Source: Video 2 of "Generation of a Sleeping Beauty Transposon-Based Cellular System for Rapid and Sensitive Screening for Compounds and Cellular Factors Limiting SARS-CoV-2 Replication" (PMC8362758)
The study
The authors engineer the human lung-derived line A549 to express the viral entry factors ACE2 and TMPRSS2 constitutively (A549-AT), and compare it with human colon-derived Caco2 cells as a model for SARS-CoV-2 infection and automated readout.

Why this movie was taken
It belongs to the non-invasive monitoring of cultures exposed to SARS-CoV-2 (probably strain FFM1). It is a single transmitted-light, greyscale panel without fluorescent markers: one central field of a well, 10x objective, in an automated plate imager at 37°C and 5% CO2. From the images the cells are probably A549-AT, but the text cites this movie number in a passage about Caco2 compared with A549-AT, so the line is unsure. The virus dose, frame interval, total duration and scale are not given for this movie, and no clock or scale bar is visible in the frames supplied. Many frames are repeats.

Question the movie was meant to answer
Does the appearance and coverage of the cell layer change over time after exposure to the virus, and if so, how and when?

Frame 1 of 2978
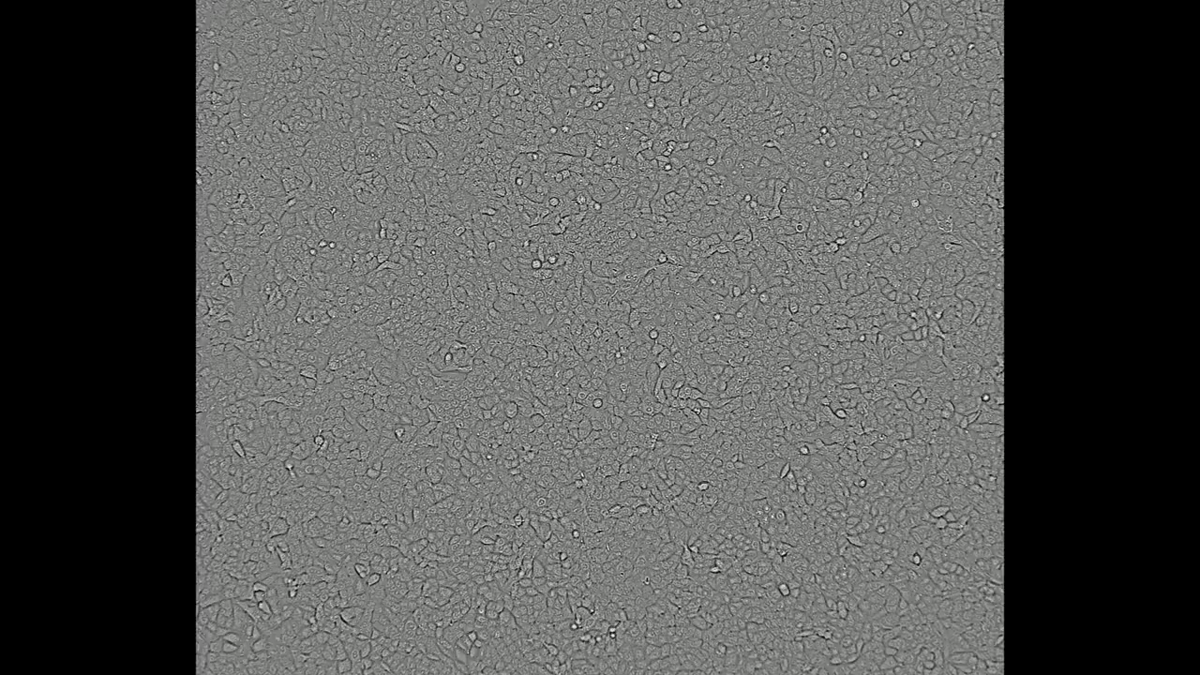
The system is a sheet of human epithelial cells, probably the lung-derived A549-AT line (Caco2 remains possible), cultured with SARS-CoV-2. If these are A549-AT cells, they carry ACE2, the receptor the viral spike binds, and TMPRSS2, the surface protease that cleaves spike so the viral and cell membranes can fuse. From other work, the released RNA genome is translated, replication moves onto remodelled ER membranes, and new virions leave within hours to infect neighbours. Spike reaching the cell surface can also fuse adjacent cells into syncytia, and heavily infected cells eventually round up, die and detach. The experiment asks whether and when that damage breaks up the layer.

At present the layer is essentially confluent and looks healthy. Flat, polygonal to spindle-shaped cells fit against one another across the field, many with a visible nuclear outline, and there are no cleared patches or obvious syncytia. Flat cells bend light weakly, so the scattered round, refractile cells stand out; they are probably a mix of dividing cells, which round up for mitosis, and loosely attached or dying ones. An intact layer does not mean an uninfected one: entry and early replication would be invisible without a marker, and any infection may simply not yet have altered cell shape.

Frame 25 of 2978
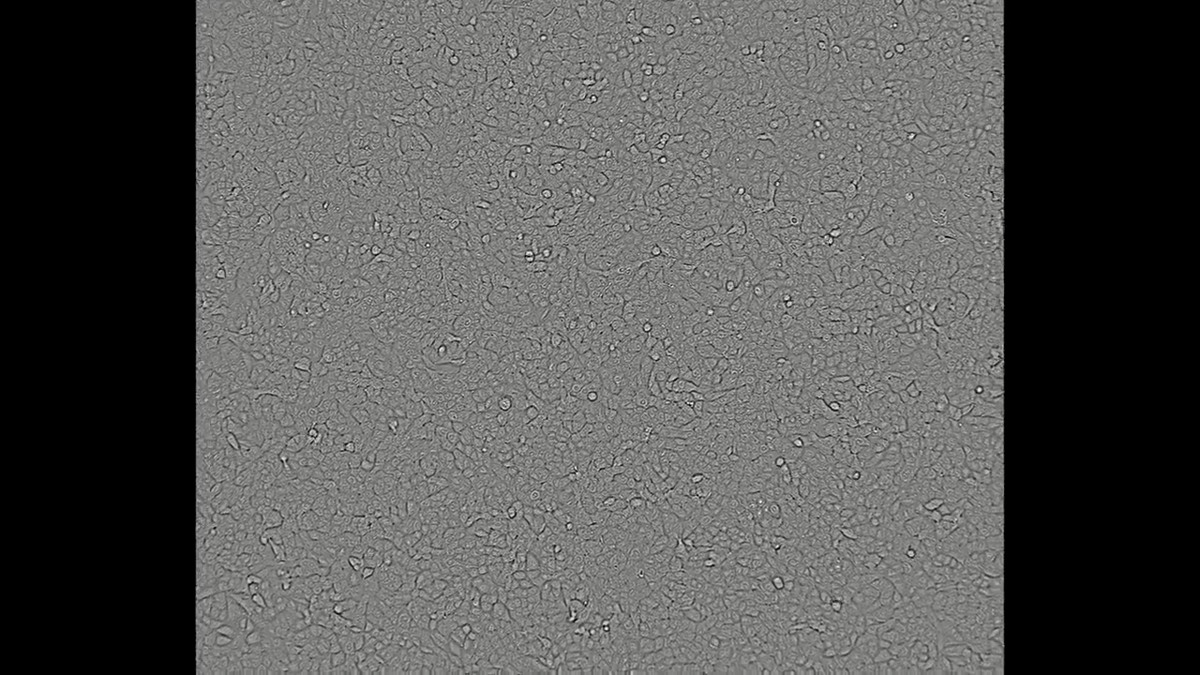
The layer is still holding together: neighbouring cells keep their contacts and no bare patches or clear syncytia have opened. Its common displacement comes from repositioning between images rather than collective migration, since all the cells shift together.

What does change is the state of single cells. In the right half of the sheet, one rounded cell has become a tight pair of small, refractile bodies by the end of the interval. This is probably a mitotic cell splitting into two daughters, although a dying cell breaking into blebs could look similar without a DNA or death marker. Elsewhere a few cells look rounder or flatter than before, while many other rounded cells persist. Such scattered, asynchronous changes fit ordinary division and turnover. Spreading infection would be expected to add clusters of rounding or fusing cells, and none is evident, so any replication under way has not yet visibly compromised adhesion.

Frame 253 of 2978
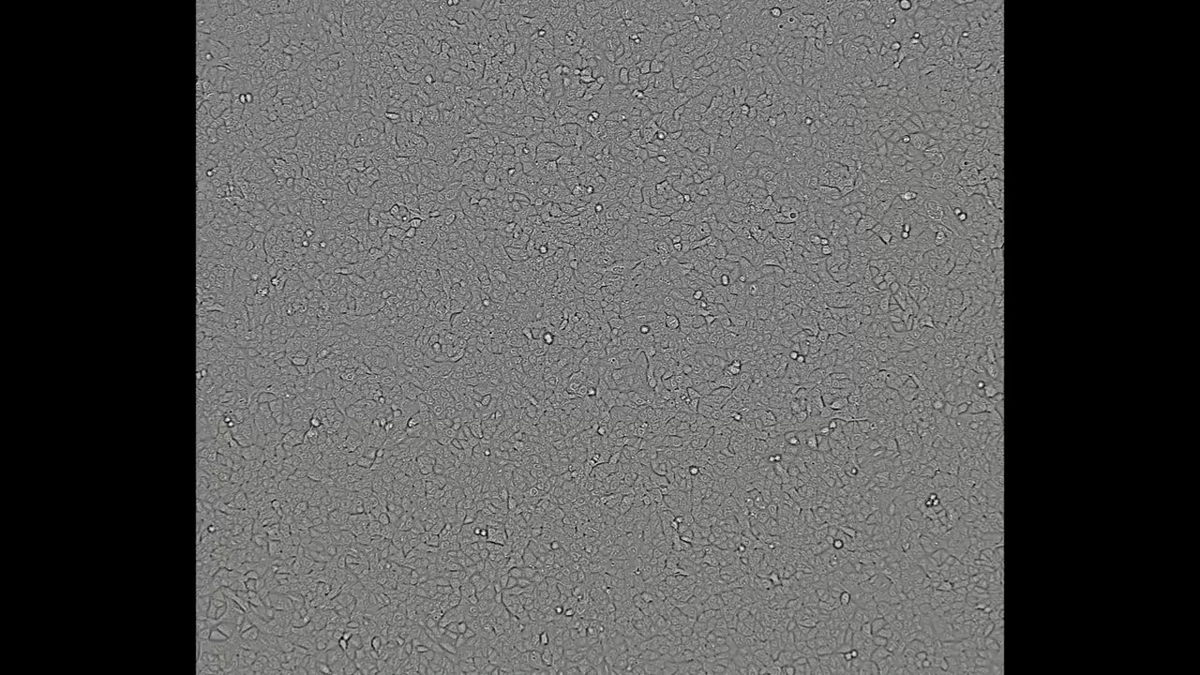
The cells are still proliferating inside an intact layer. In the lower right part of the sheet, several flat cells round up in turn, split into a pair of similar-sized bodies, and in some cases these flatten back among their neighbours. That full sequence points to mitosis rather than blebbing death: a cell loosens its adhesions to build the spindle, and its daughters re-spread after cytokinesis. The events are scattered and asynchronous, as in a cycling population.

Not every round cell follows this course. One tight pair stays small and refractile almost throughout, and another rounded cell becomes a pair and then a compact cluster of about four bodies without re-spreading. These are probably loosely attached or dying cells, or in the second case a blebbing one.

Neither foci of rounding nor bare patches appear, so any viral replication has not yet visibly stopped division or damaged the layer. Turnover unrelated to the virus explains these changes equally well.

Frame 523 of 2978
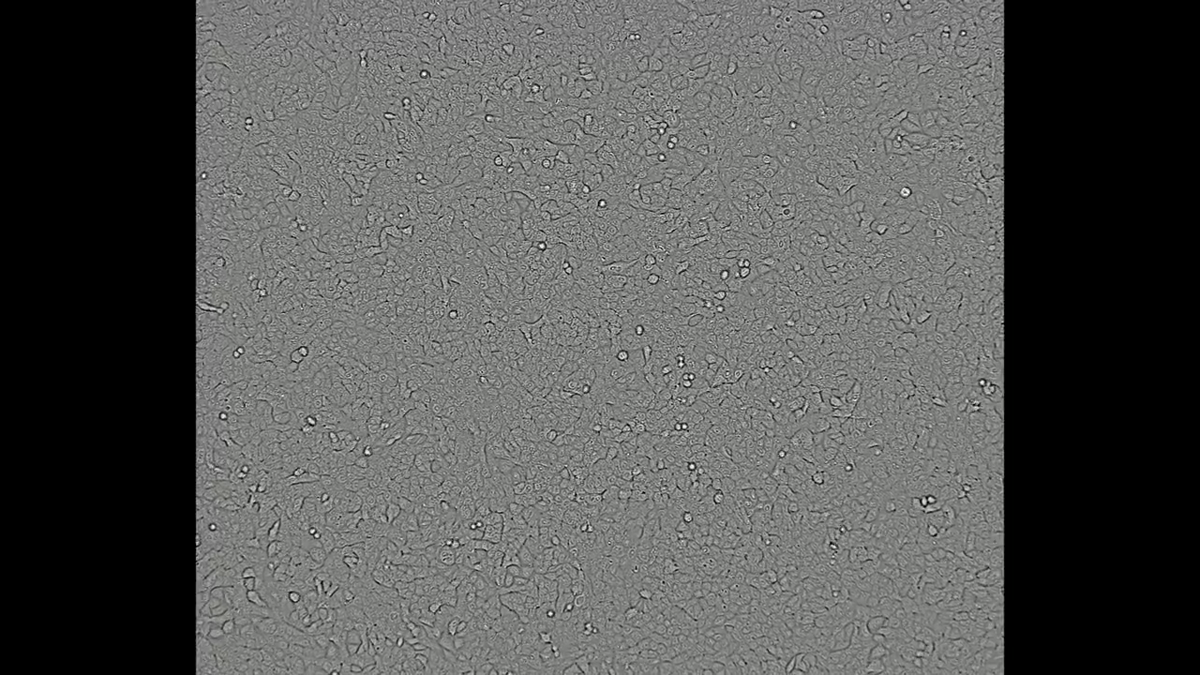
The layer stays confluent and keeps dividing, but some cells now fail to flatten after they split. Right of centre, one cell swells into a large sphere, elongates and then disappears back into the sheet, and a nearby refractile pair also flattens: normal mitotic exit, in which daughters rebuild adhesions and re-spread.

A little below them, two neighbouring cells round up and become a group of about four small, refractile bodies that persists to the end of the interval. These are probably two divisions whose daughters have not re-attached, perhaps because the crowded sheet leaves little room, or because the cells are stressed or dying. The cluster of bodies noted earlier in the lower right also persists, which supports poor attachment or death there.

Several more cells have rounded near this group by the end. It could be the start of an infection focus, but new mitoses explain it equally well; no gap or syncytium accompanies it.

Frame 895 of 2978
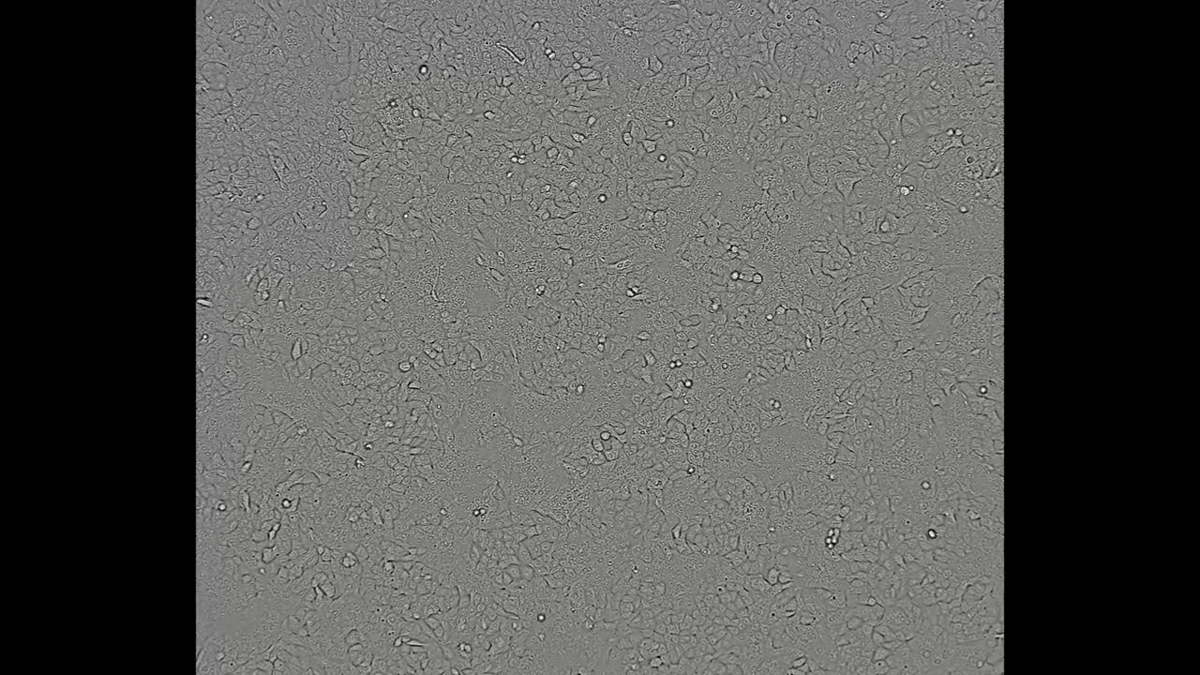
The cells are now probably fusing into syncytia, the first change here that points clearly to productive infection. In the left-centre of the sheet, cell outlines fade in a small area, which becomes a rounded, granular patch and keeps widening as bordering cells stretch or lose their edges. This is not a single origin: patches right of and below centre and near the lower-left corner lose their outlines over the same period, from about frames 541 to 676, and more follow. By the end several are broad and seem to be merging. Near-simultaneous, separate foci fit several independently infected cells better than spread from one.

The patches look like continuous cytoplasm with grains, probably clustered nuclei, gathered inside, so fusion fits better than detachment, though unlabelled images cannot exclude thin or bare areas. Infected cells probably display spike on their surface, which binds ACE2 on neighbours and, once cleaved by TMPRSS2, joins the membranes. Each fusion would bring more neighbours into contact, explaining the outward growth.

Rounded, refractile cells become about a third fewer late in the interval, perhaps because division is slowing or because fused areas no longer contribute any. Rounding was therefore a poor guide to infection foci: the patches grow from flat cells.

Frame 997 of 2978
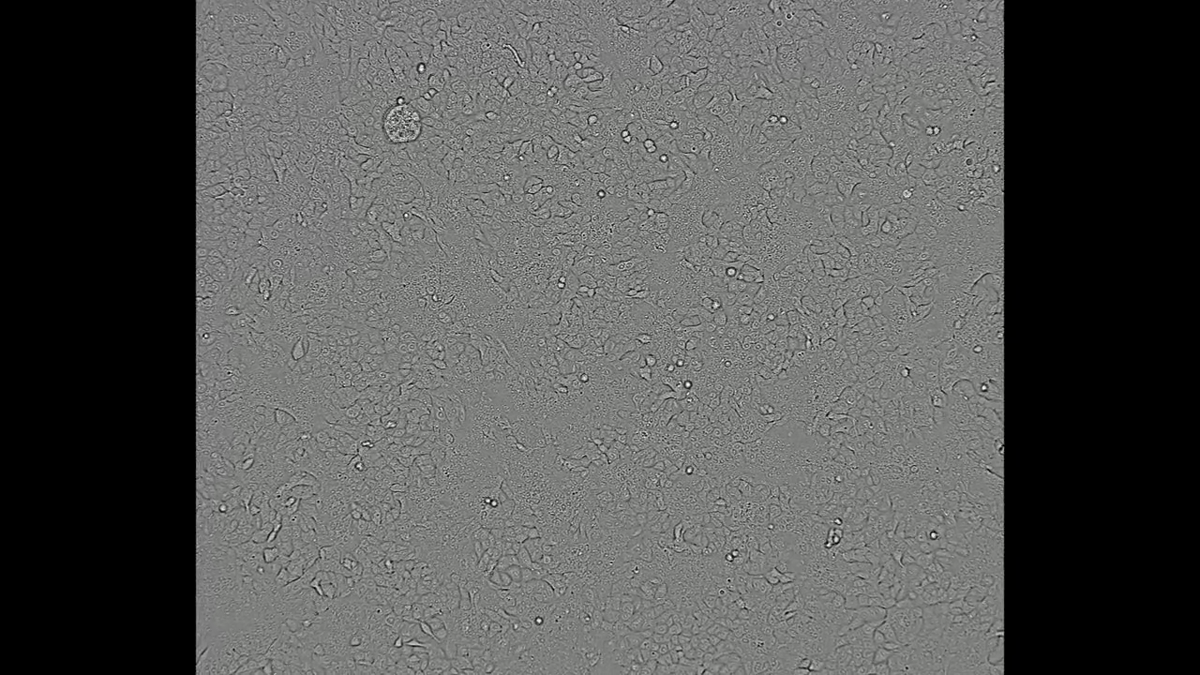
One of the fused patches has probably collapsed into a multinucleated sphere, the first sign of a syncytium losing its grip on the substrate. In the upper left of the layer, a flat, granular area with no clear border rounds up over about 50 frames, gaining a sharp outline and several times the area of a neighbouring cell. The outline is most complete near frame 945. It then frays along part of its length by the end, while the body stays in place and its interior becomes coarser, with grains that are probably nuclei and vacuoles. Actomyosin tension winning over weakening adhesions would explain the rounding; the fraying suggests that the cortex cannot hold this tension for long. The sphere is probably still tethered, and no clear bare gap opens around it. Whether it is dying cannot be told without a viability marker.

The other patches remain flat and widen only modestly, so fusion and collapse are separate steps. Cells outside them still divide: near the sphere, some round up and split into pairs, and at least one pair re-spreads. Rounded cells nevertheless stay about a third fewer than before the patches appeared, as expected if fused areas have stopped dividing while the unfused remainder continues.

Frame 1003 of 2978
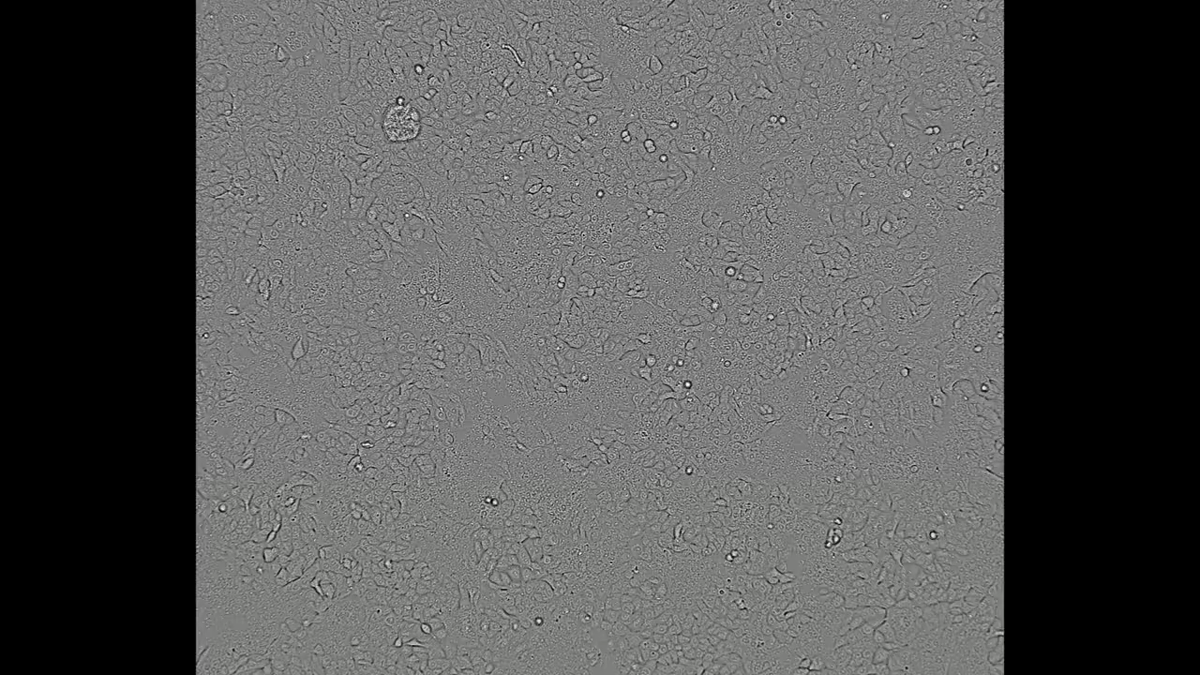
The layer is essentially holding its state over this very short interval: fused patches remain flat and attached, neighbouring cells keep their outlines, and no bare area opens. The slight overall shift and change in contrast affects all the cells together, so it is not a biological response.

The collapsed body in the upper left remains in place at about the same size. Its interior is still coarse but becomes no coarser than the small field-wide change in contrast can explain, so no rapid rearrangement of nuclei or vacuoles is visible. Its outline stays incomplete, continuing the loss of a taut edge that followed its rounding. Whether its membrane is still intact cannot be judged without a viability marker.

In the right part of the sheet, one granular patch has a smooth, curved margin around gathered grains, consistent with nuclei pooled in shared cytoplasm. It does not round up as the upper-left body did, so collapse remains a local event, supporting the view that a syncytium can persist flat for some time after fusing.

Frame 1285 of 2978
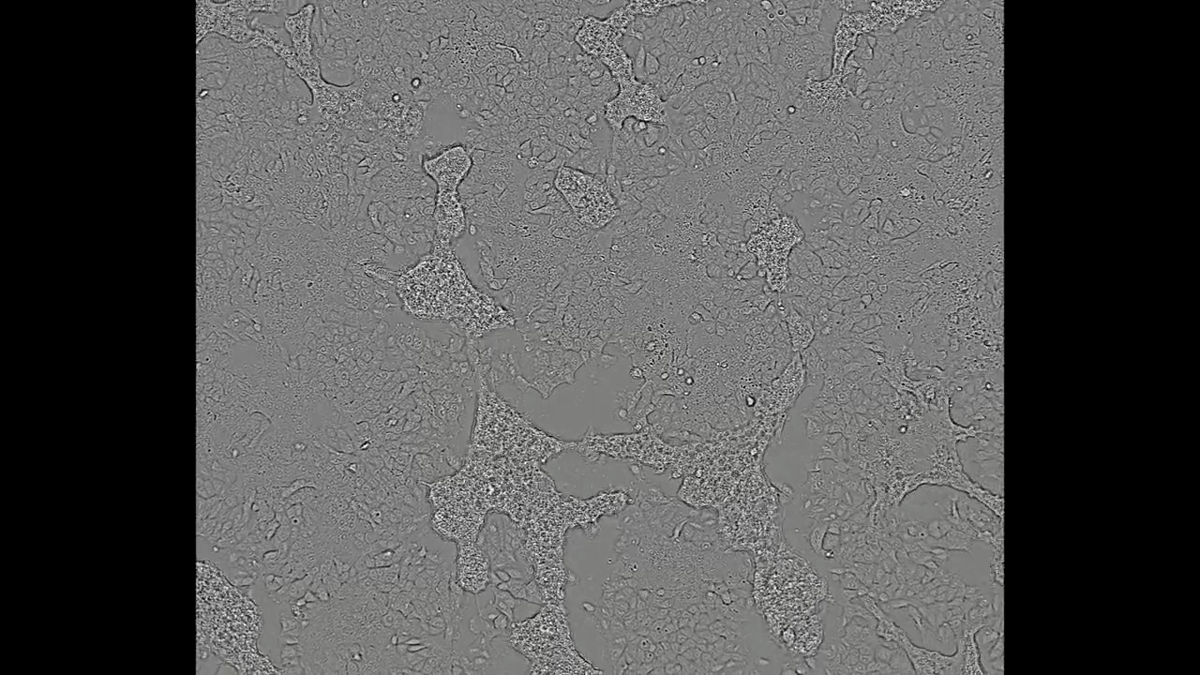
The syncytia are now contracting en masse, and this is what breaks the layer open. A fused sheet in the lower right pulls in first, alongside another at the lower-left corner. The centre follows, then the left and upper regions, and finally the right edge. Each flat area quickly condenses into a thick, granular band, leaving smooth, apparently bare substrate, about 4% of the field by the end, then changes more slowly.

Concave margins strung between anchor points suggest that actomyosin tension in shared cytoplasm is overcoming adhesion. One bridge between two masses thins and snaps, its stump retracting, as expected of a structure under tension. Pull through such links may trigger neighbouring collapses, but infection stage probably sets when each patch is ready. In the centre, left and bottom-centre areas, still-flat cytoplasm turns coarsely grainy some 50 to 100 frames before its edges move, while islands of outlined cells do not; the grains may be vacuoles or crowding nuclei. In the upper centre, a patch with no visible link to the bands also turns grainy and rounds alone into an oval, whose sharp rim later partly fades.

Islands of cells with individual outlines stay flat between the bands, so loss of coverage is mostly retraction of fused cells rather than general detachment. Such coherent retraction strengthens the fusion reading, and collapse is no longer the local event I described earlier.

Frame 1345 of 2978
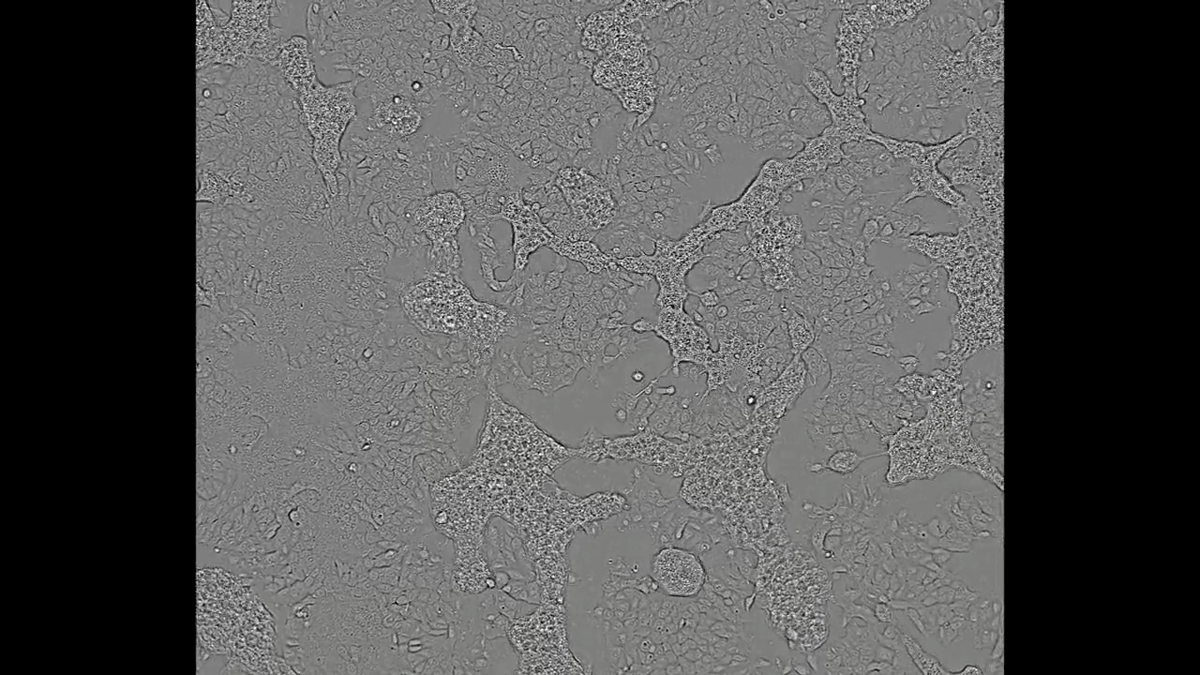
The contraction is still recruiting syncytia that had stayed flat, now mainly in the right half of the layer. The fused mass at the lower right condenses first, then cytoplasm along the right edge draws in progressively upward, opening smooth, apparently bare gaps. Meanwhile a flat, grainy area right of centre gathers into a long branched band. The masses that collapsed earlier barely shorten, so each syncytium probably contracts quickly and then stalls against its remaining anchors.

The stepwise spread along the right edge fits pull passing through connected cytoplasm. Yet in the lower centre a small patch, with no visible bridge to other masses, rounds into a compact, sharply bordered body. Pull from a neighbour therefore seems unnecessary there; infection stage or syncytium size may set the timing, with shape depending on anchorage.

Separate flat cells persist beside the bands, some stretched at gap edges, and much of the left side remains covered. Survival or infection of those cells cannot be judged here.

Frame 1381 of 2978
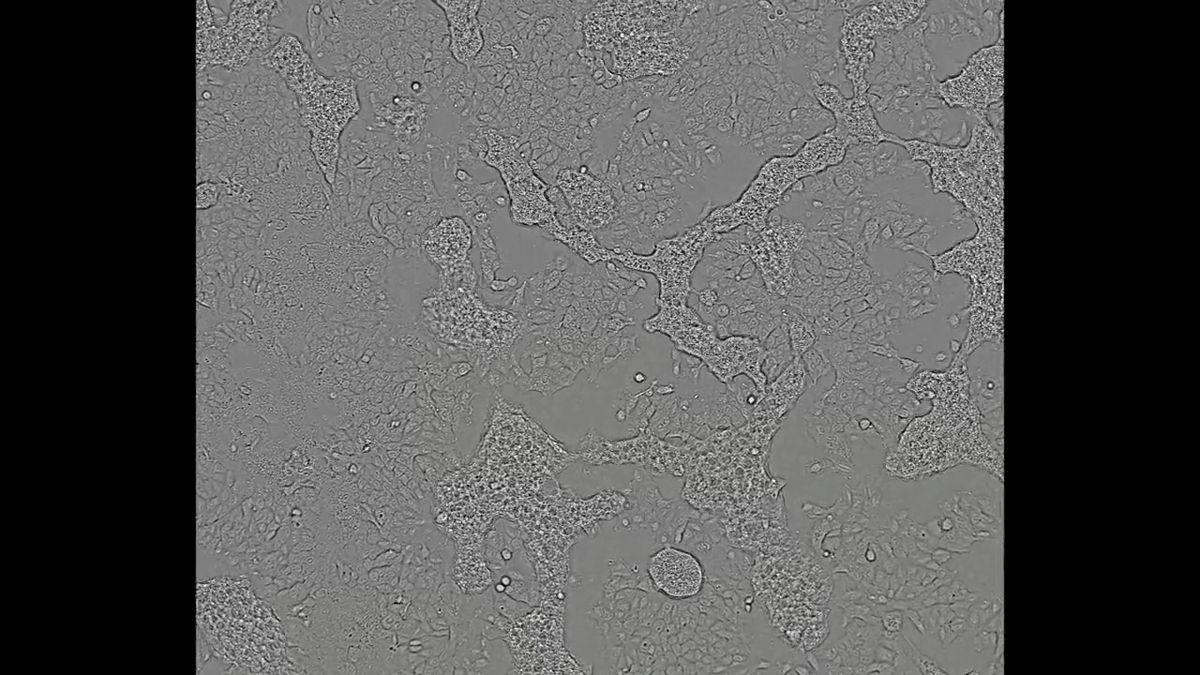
The contracting syncytia are now consolidating, as slender arms thicken or merge into smoother masses. Along the right edge, a forked arm draws into the neighbouring band within the first half of the interval: the openings between them close and ragged edges become one concave margin. Tension in the shared cytoplasm and cortex would shorten free edges this way, though whether the membranes join or merely press together cannot be seen.

Further recruitment is local. A patch near the upper-right corner pulls away late, its thin strands disappearing as a gap opens, while the branch right of centre condenses into a lobed band. Left of centre, a slender hooked strand is lost and a grainy area gathers into a straighter arm, suggesting release of one anchor and redistribution of load.

The large lower-centre masses barely shorten, supporting contraction followed by stalling. Individually outlined cells remain beside the bands but do not visibly refill the gaps, so retraction outpaces any repair.

